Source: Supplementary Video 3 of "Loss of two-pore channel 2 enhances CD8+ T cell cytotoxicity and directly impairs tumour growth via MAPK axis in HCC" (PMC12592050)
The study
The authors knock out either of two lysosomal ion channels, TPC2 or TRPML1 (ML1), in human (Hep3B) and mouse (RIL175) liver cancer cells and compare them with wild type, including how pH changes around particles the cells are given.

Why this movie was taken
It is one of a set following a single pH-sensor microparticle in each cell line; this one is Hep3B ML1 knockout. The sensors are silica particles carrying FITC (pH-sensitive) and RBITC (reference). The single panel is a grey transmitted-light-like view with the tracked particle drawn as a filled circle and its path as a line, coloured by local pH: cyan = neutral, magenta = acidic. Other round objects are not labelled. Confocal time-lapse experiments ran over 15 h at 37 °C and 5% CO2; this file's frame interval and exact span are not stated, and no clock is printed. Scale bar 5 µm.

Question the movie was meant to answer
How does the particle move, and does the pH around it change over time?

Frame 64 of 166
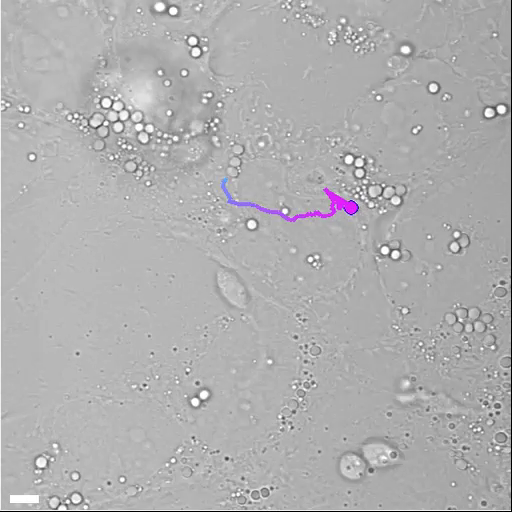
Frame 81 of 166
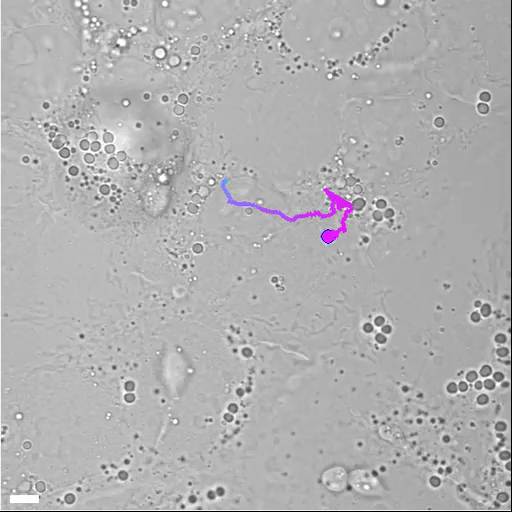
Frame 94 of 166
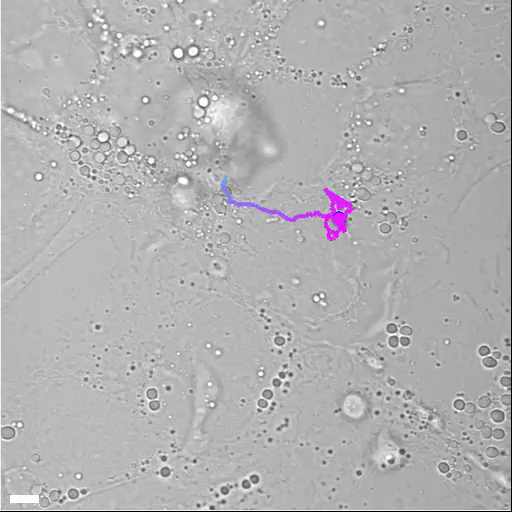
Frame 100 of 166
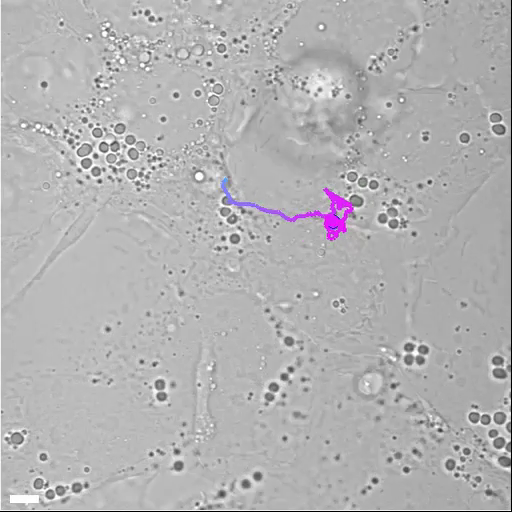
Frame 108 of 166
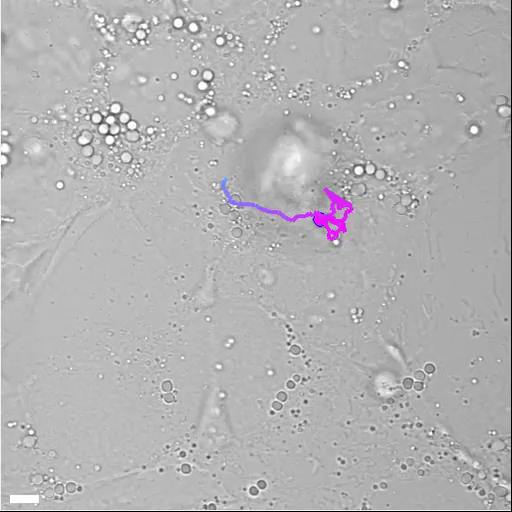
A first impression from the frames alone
A small body of about 8-10 µm changes shape and travels tens of micrometres. Seen: an elongated body appears near frame 57, looks rounded at frames 67-71, then spindle-shaped with a thin tail at 76-90, and lies roughly 35 µm from its first position by frame 143 if it is one object. A nearby particle pair shifts much less overall. It is much smaller than the surrounding spread cells. Inference: it could be a motile cell fragment or cytoplast, an apoptotic body being dragged, or the visible part of a thin protrusion. The earlier notes do not describe it.

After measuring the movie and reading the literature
A small cell-like body crosses a larger cell
In one liver cancer cell movie, one small body appears at a retracting cell edge, rounds up, stretches and shifts about 28 µm relative to beads in a larger cell; it looks like the motile cell fragments already known as "blebbisomes", but whether it is detached or lacks a nucleus was not tested.

What cannot be settled comes first. There is no DNA or membrane stain and only one plane is shown, so whether this body is detached, lacks a nucleus or drives itself is untested. The account below concerns 1 body in 1 movie.

The first reader saw a small body change shape and travel. Close viewing shows one continuous object from about frame 55 until it reaches the lower edge near 159, with no repeated frame or large splice.

At frames 44-54 a thin cell margin with a tapered tail is retracting at that place, and from 55 a compact elongated body sits there. The change is rather sudden and focus varies, so origin from that edge is likely, not proven. At 62-68 a thin thread runs from the body to a small swelling. The body rounds: aspect ratio falls from 2.9 to 1.1 by frame 70, about 5 µm across. It stretches to 17-19 µm including its tail by 87-98. At 104-122 it has a broad granular front and a thin trailing thread, and later it rounds again.

The travel is real but smaller than it looks. The body moves 38 µm in the image between 57 and 143; the nearby bead pair moves 12.6 µm. Relative to the pair it moves about 28 µm, most of it before frame 90. At 118-138 its movement is mostly shared with the pair, and at 67-72 the pair moved more than the body. If Fig 1i's 490 min covers all frames, net speed is about 7 µm/h; the Methods' 2 min interval would make it faster. Sizes rest on the printed bar, which the Methods' field size contradicts by 2.3-fold.

The best reading, about even odds, is a motile cell fragment crossing a larger spread cell. The main rival is a bulge still attached by its threads. A small whole cell remains possible; passive debris fits poorly with repeated rounding and spreading.

The source paper does not mention it in the passages, legends and Figure 1 examined; the image of Figure S1 could not be opened. The nearest known case is blebbisomes: 5-20 µm, without a nucleus, formed in a retraction event and motile (PMC11906356). This body matches in size, apparent origin and movement, but shows little blebbing.

No clear equivalent was seen in 0 of 5 sister movies, viewed as spaced frames. Other rounded bodies share this field but were not tracked. Nothing can be said about TRPML1. DNA and membrane dyes with z-stacks would decide.

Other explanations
1. Still-attached bulb: end or bulge of a long thin protrusion or nanotube of a very flat or out-of-plane cell. About 30%. For: threads before and behind it; emergence at a cell edge. Against: the thread side changes while the body stays whole; no cell body seen at the far end. Not excluded.
2. Small whole cell with a nucleus. About 10%. For: cell-like shapes and granular interior; the Methods' field size would make it 2.3 times larger. Against: about 5 µm when round on the printed bar; appears at a flat edge.
3. Apoptotic body or debris dragged by the host. About 7%. For: a bright dome-shaped cell of unknown state in the same field; late movement mostly shared with host beads. Against: repeated rounding and spreading; most early movement is relative to the beads.
4. Engulfed fragment inside the host. About 2%. No vacuole rim seen; depth not tested.
5. Artefact (drift, focus, several objects). About 1%: contradicted by continuity and landmark-relative motion.

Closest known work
PMC11906356 (opened), the nearest: blebbisomes. Same: bodies of 5-20 µm without a nucleus, formed in a single retraction event while joined by a membrane nanotube, moving independently of cells, released by several cancer and normal cell types. Differs: identified with dyes and by marked blebbing; liver cells or TRPML1 knockout are not named in the passages read. Here only shape and motion are seen, with little clear blebbing. What is left as new: at most one unstained example in a Hep3B TRPML1-knockout culture (genotype by file name), moving across a neighbouring cell.
PMC12341899 (opened): enucleated Amoeba proteus keep cell-like migration; same = movement without a nucleus; differs = organism, enucleated by micromanipulation.
PMC12540046 and PMC12905855 (abstracts only): commentary and review on blebbisomes.
PMC5206284 (abstract only): model of lamellipodial fragments switching between symmetric resting and polarised moving states.
PMC10825694 (abstract only): TRPML1 loss reduces cancer cell migration; nothing on fragments in the abstract.

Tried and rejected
Automatic template tracking: lost the body around frames 71-74 and sat on background; discarded after overlay. Automatic outlines from 104 on: leak into beads, not used. Global drift as the whole cause: rejected, since two landmarks moved much less than the body overall, though drift or host movement explains most of 67-72 and 118-138. Splice or repeated frames: none found. A link to TRPML1 loss: untestable, one field per genotype. Smooth openings in the wild-type cell sheet of Video 1: not granular moving bodies, not counted as repeats.

